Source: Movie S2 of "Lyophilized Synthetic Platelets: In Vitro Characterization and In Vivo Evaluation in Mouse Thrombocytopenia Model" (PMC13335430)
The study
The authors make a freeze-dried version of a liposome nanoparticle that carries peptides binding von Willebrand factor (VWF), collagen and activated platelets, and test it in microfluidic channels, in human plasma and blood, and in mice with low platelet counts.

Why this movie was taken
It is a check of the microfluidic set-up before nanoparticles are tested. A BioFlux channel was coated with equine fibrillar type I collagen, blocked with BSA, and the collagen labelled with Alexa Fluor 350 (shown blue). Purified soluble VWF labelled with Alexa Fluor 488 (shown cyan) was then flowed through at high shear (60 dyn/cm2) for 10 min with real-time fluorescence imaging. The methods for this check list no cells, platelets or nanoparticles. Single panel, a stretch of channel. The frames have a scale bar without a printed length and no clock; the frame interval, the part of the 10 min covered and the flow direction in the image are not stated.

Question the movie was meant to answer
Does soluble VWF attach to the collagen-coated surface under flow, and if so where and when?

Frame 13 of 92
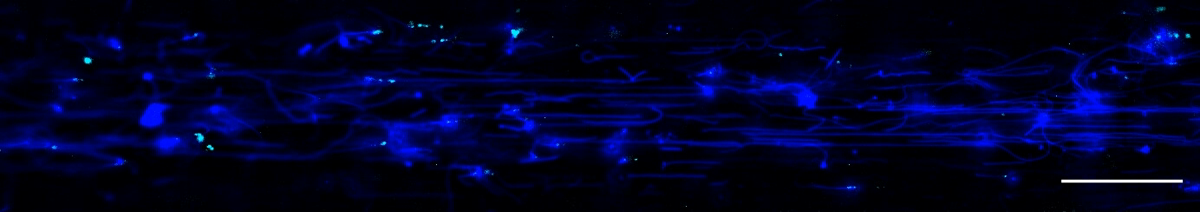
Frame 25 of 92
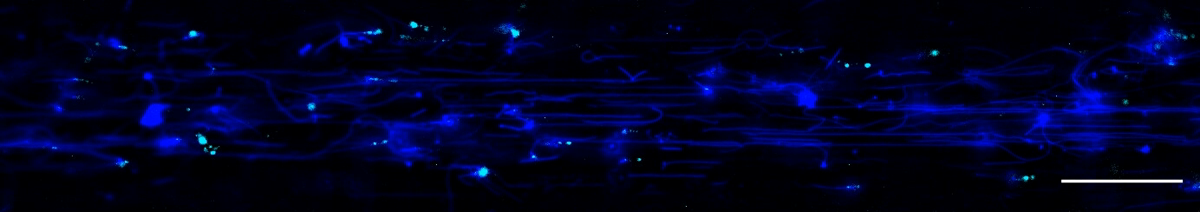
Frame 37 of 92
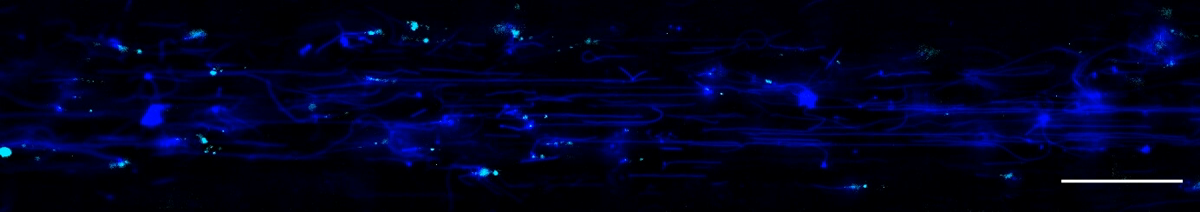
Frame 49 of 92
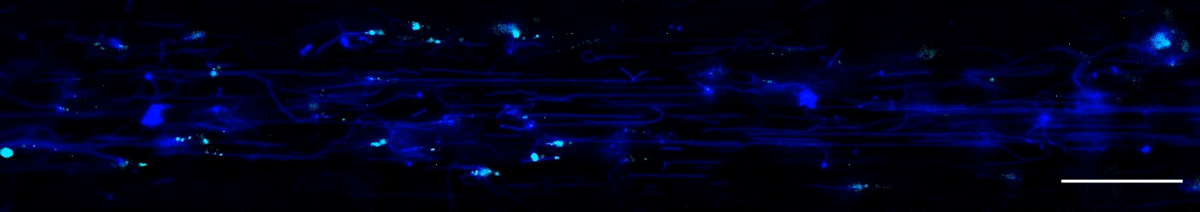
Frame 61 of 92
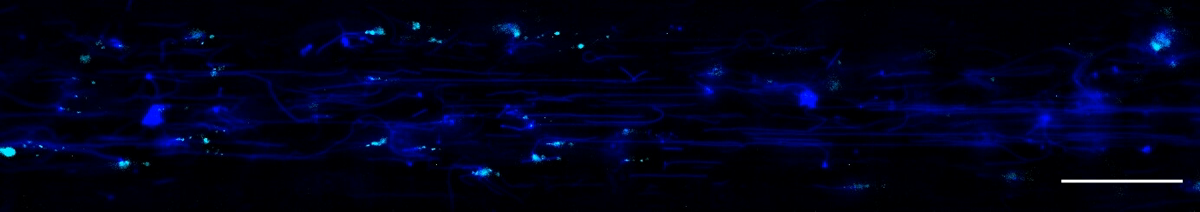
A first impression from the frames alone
Purified 'soluble' VWF arrives as large preformed packets instead of building up gradually. Frames: many deposits are absent in one sampled frame and near full size and brightness in the next, then shrink or fade. Known: single VWF multimers would be expected to give dim, gradually summing signal. Inference: the stock or tubing may contain VWF clusters, or clusters form under shear upstream and arrive whole. This would change what the set-up check shows, because collagen may be filtering aggregates as well as binding soluble multimers.

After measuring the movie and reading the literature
Clotting protein appears in sudden bright spots
In a test meant to show a dissolved clotting protein coating collagen, 93 of 97 bright deposits got most of their signal in a single frame, and most newly landed spots then faded or left, which suggests, but does not prove, that ready-made clumps were being caught.

Von Willebrand factor (VWF) is a long chain protein expected to coat collagen molecule by molecule as it flows past. This movie checked that coating before nanoparticles were tested. The first reader thought deposits arrive as large preformed packets. No available movie shows VWF in flight, without collagen, or after filtering, so the 'preformed' part cannot be tested here.

What can be seen is sudden appearance. In M2, 93 of 97 bright deposits gained more than half their signal in one frame, and 45 of 51 dimmer ones did too. Slow rises inserted artificially never exceeded 20% per frame. Arrivals are scattered independently in time and blue sharpness does not jump, so this is not a refocus or splice. Most arrivals fade: 110 unsaturated ones kept a median 13% after fifteen frames.

'Large' is true only for a minority: nine of 180 jumps cover 80 pixels or more. Nor do large jumps account for nearly all the signal; they make roughly half of positive change in small tiles, the rest being noise, movement or small increments.

The two nanoparticle movies give a partial repeat. VWF sites step in 65 of 113 and 66 of 113, against 12% and 9% of red nanoparticle sites, which mostly build up smoothly. Where nanoparticles are sparse, 50 of 56 and 24 of 32 VWF sites step; where dense, only 15 of 57 and 42 of 81 do. VWF joining nanoparticles, or colour crosstalk, could explain that difference. First landings are brief there too, keeping 6% and 23% after fifteen distinct frames. Of 165 such landings, 43 reach about 5 micrometres and one reaches 10.

My best inference is that the larger, compact spots are VWF clumps caught whole, at about 65%. The Methods describe labelling and overnight dialysis with no filtration or sizing of VWF. Very fast growth at the wall, debris, or, for small spots, single bright multimers remain open. Fading may mix bleaching, erosion and detachment.

The paper reports VWF 'assembly' without a time course; Figure 3A shows similar blobs. The S6 and S7 pictures would not open. VWF self-association on collagen is already reviewed in PMC3488313, so what remains is a set-up caution: these spots may not report smooth coating by dissolved VWF. Filtering the labelled VWF just before perfusion, with faster imaging, would decide it.

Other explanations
1. Fast assembly on the wall within one frame interval (about 0.17). For: VWF self-association onto bound VWF is established. Against: compact large spots complete at first appearance on dark places. Not excluded without faster imaging.
2. Clumps formed by shear upstream rather than in the stock: a version of the best explanation that these movies cannot separate from it.
3. Single large multimers arriving singly and seen as blurred bright points: plausible for the small majority; not tested, no brightness calibration. Does not fit the 5 um or wider minority well.
4. Fluorescent debris or label precipitate rather than VWF (about 0.1): untestable here.
5. Display threshold hiding a dim gradual film: cannot be excluded for film; does not by itself make steps, since red particles rise smoothly and dim sites step too.
6. Hopping from upstream (about 0.05): a left-side loss precedes 7.2% of arrivals, shuffled mean 4.2% and shuffled maximum 7.2%, so a small excess is possible; bright ones 2.2% against 4.0%. Some packets do creep right and leave.
7. Focus jumps or splices: blue sharpness changes by at most 5% between frames after frame 2, and arrivals are not synchronised. Sharpness does rise slowly over the movie (0.071 to 0.122), partly because bleaching lowers the mean it is divided by, so slow focus drift is not excluded.

Fading: bleaching, erosion, detachment and axial movement are not separated. Local maxima without re-arrival kept a median 0.43 over frames 31-61 (n=18) and 0.79 over 61-91 (n=13), some rising above 1, so the selection leaks. These survivors make one common bleaching rate unlikely, given a 3-frame half-life after landing, but this is a selected set.

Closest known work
Nearest opened: PMC3488313 (passages), review of VWF self-association: soluble plasma VWF self-assembles into fibre networks on collagen, adheres at high shear as a web, and can associate in static conditions and in solution with ristocetin. Same: platelet-free multi-multimer VWF assemblies. Different: networks formed on the surface, not compact spots appearing whole and fading.
PMC7488753 (opened, passages): BioFlux study of soluble and immobilised VWF; rolling VWF-platelet aggregates above a shear threshold. Same device type; different because platelets are needed.
PMC12687593 (not opened, search opening only): simulated reversible VWF-platelet aggregates.
Colace and Diamond 2013 and Schneider 2007 were seen only as references and not read, so direct VWF-on-collagen imaging is not fully checked.
Left as new: a count of one-step arrival and quick loss in this set-up.

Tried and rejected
- My earlier statement that nearly all visible M2 signal comes from clumps: withdrawn, since large steps make about half of positive tile change.
- My earlier statement that fading is much weaker in M3/M4: withdrawn. It came from sites measured at their biggest step (kept about 0.9 at +5). For clean first landings, M3 kept a median 0.29 at +5 and 0.06 at +15 (n=81) and M4 0.46 and 0.23 (n=84); 38% and 26% are gone in one frame. The two measures differ because landings that stay are over-represented among site peaks.
- My earlier 10-17 um size: it used the area of the eight largest M3 jumps; half-maximum widths reach 10 um in only 1 of 165.
- First M3 run with repeated frames left in, and crash on M4: superseded.
- Diffuse VWF on fibres: none detected.
- Rightward creep after landing: median 0.58 px in 3 frames, 64% rightward, p=0.007, n=59: weak hint of flow to the right.
- Nine literature searches found no matching report; they cover open titles and abstracts only.

